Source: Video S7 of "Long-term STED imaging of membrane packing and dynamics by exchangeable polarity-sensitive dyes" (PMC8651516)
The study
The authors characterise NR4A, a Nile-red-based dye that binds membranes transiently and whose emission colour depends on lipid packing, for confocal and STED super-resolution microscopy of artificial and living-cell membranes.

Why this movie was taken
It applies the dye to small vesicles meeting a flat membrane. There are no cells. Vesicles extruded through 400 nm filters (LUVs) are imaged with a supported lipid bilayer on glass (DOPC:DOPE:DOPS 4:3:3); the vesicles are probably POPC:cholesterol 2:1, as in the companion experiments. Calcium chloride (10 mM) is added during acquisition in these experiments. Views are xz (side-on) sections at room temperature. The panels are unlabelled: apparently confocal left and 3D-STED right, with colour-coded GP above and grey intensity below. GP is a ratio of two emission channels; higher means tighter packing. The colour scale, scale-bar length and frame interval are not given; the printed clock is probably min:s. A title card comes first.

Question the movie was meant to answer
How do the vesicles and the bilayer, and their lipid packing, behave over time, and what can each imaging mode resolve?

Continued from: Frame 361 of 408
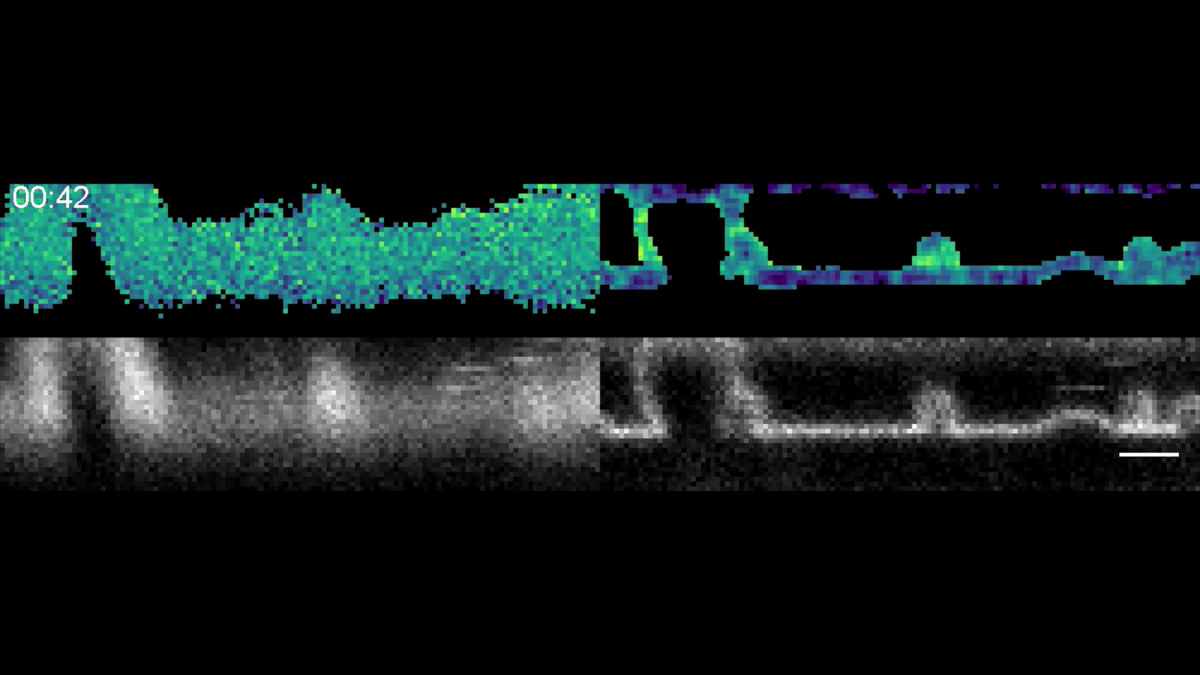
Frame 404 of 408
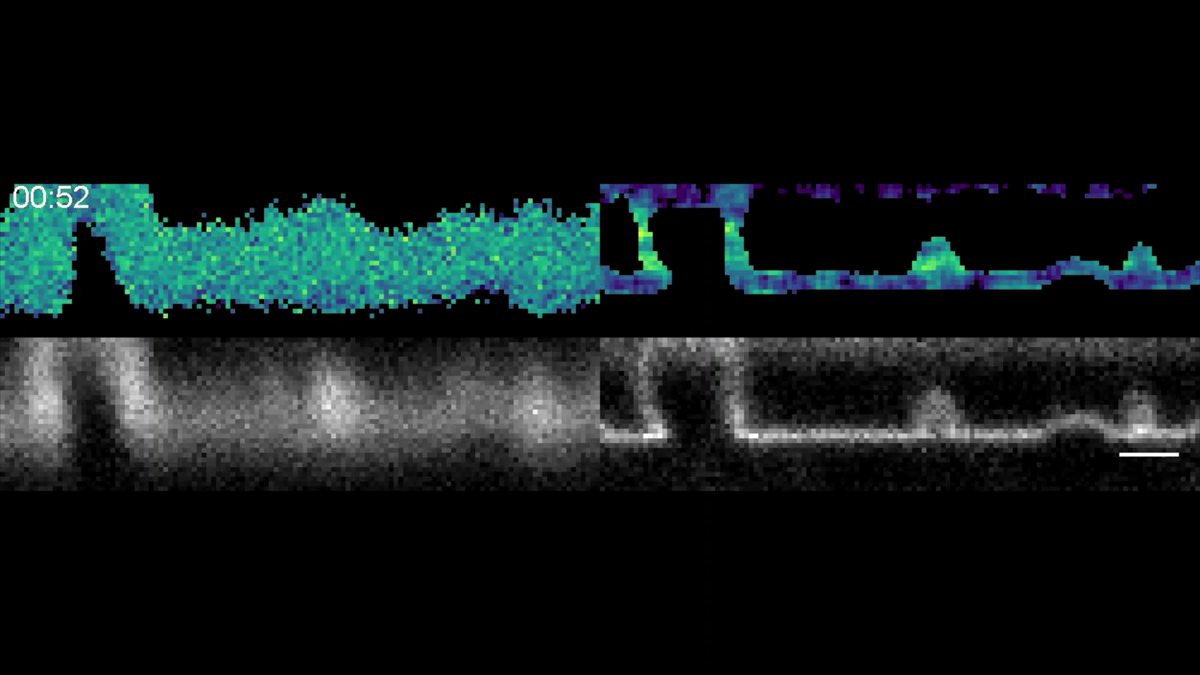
The system finishes absorbing its smaller remnants while the central dome and the arch persist. The sloping membrane left by the small vesicle beside the compartment's right wall straightens between 00:43 and 00:44 into one clean, upright wall. As it does, the compartment's opening onto the glass widens from about 420 nm before the shared foot was lost to about 520 nm. That outward step favours the vesicle's membrane and lumen joining the compartment over mere drift out of the section. The cleared wall has the higher GP of the opposite wall, which fits my orientation explanation, although losing overlapping low-GP membrane could do the same.

At 00:43 the right-hand vesicle beyond the arch, which had held its shape since about 00:10, drops from about 210 nm to less than half that height, and bilayer again fills its open base. It probably flattened into the bilayer, perhaps helped by the contact two seconds earlier, though it could have moved out of the section.

At 00:47 a bright, very high-GP vesicle, streaked by motion, appears on the bilayer outside the left wall; by 00:48 it is gone and local GP is low again. A brief, reversible contact is likeliest, but rapid fusion and lipid dispersal between scans cannot be excluded.

The central vesicle remains a dome about 30 seconds after its lipids mixed. Its base stays dimmer than the bilayer but does not widen into an arch. Lipid mixing, and probably a narrow pore, evidently do not force collapse; adhesion or trapped fluid may preserve its shape.

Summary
Ordered vesicles settle on the PS-containing bilayer and merge with it, perhaps helped by calcium. Docked vesicles keep high GP; once a lipid connection opens, their lipids mix and NR4A reports looser packing. An omega-shaped compartment is already open to the bilayer at 00:00. A vesicle lands by 00:03 and collapses to a mound by 00:04, before its GP has fallen; from 00:07 it opens from beneath into an arch, which sags at 00:21. Others mix while keeping their shape: one lodged against the compartment (00:08 to 00:11), one beyond the arch (by 00:11), a central one that first skims along the surface (00:20 to 00:22), and one on the arch's far flank that lingers about three seconds before its GP falls at 00:29. From 00:26 the membrane under the central dome is dimmer, suggesting a narrow pore. At 00:42 to 00:44 the vesicle beside the compartment is absorbed into it and the compartment's opening widens; at 00:43 the right-hand vesicle beyond the arch flattens or leaves. High-GP vesicles touch and leave at 00:41 and 00:47. The compartment's roof is about twice as bright as the faint band seen elsewhere at that height, so it is probably real membrane, with the band an optical side lobe.

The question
The movie answers partly. It clearly shows vesicles losing high GP on the bilayer while some keep their shape: compare 00:20 (frame 267) with 00:30 (frame 310) and 00:52 (frame 404). The flat bilayer stays low in GP throughout. STED resolves lumens, domes, the arch and the open bases; confocal detects arrivals and the broad GP decrease but smears contacts vertically. Lipid mixing is well supported. Full fusion is well supported for the arch, whose open base resembles the arches formed by larger vesicles in the same study, and probable for the vesicle absorbed by the compartment. For the central dome it is only suggested, because no contents marker was used and a narrow pore is not resolved. Calcium's role is untested, without a visible addition or a calcium-free control, and the vesicles probably carry no PS of their own.

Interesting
First, lipid mixing and collapse are uncoupled in both directions: the first vesicle flattened before its GP fell, while the central dome lasts about 30 seconds after mixing. Its base was nearly as bright as the bilayer until 00:25, then about 30% dimmer to the end, as if hemifusion gave way to a narrow pore four to five seconds after mixing. I am confident of the persistence and fairly confident of the dimming, less so of the cause. A contents dye and leaflet-specific lipid quenching would test this.

Second, vesicles can wait for seconds, then mix within one to three. Opening the connection may therefore be the slow step. Confidence is moderate to low, because few vesicles were seen and some left the section. Faster imaging of many vesicles, with calcium, PS and DOPE varied, would give waiting-time distributions.

Third, steep membrane keeps higher GP than flat membrane long after joining: the compartment's walls and the central dome have similar raised GP, and the arch falls to flat-bilayer GP once it sags. In the same study's giant-vesicle recording, the walls of a fused vesicle stay slightly above its roof and the bilayer for more than ten minutes. Trapped ordered lipid should not last that long, so dye orientation or excitation and depletion geometry is likely; GP of a related dye, Laurdan, does depend on excitation polarisation [PMC12207572]. The wall difference is much smaller in confocal here, which also points to optics. Confidence is moderate. Rotating the polarisation, imaging a single-composition vesicle and bleaching a labelled lipid in the wall would test this.

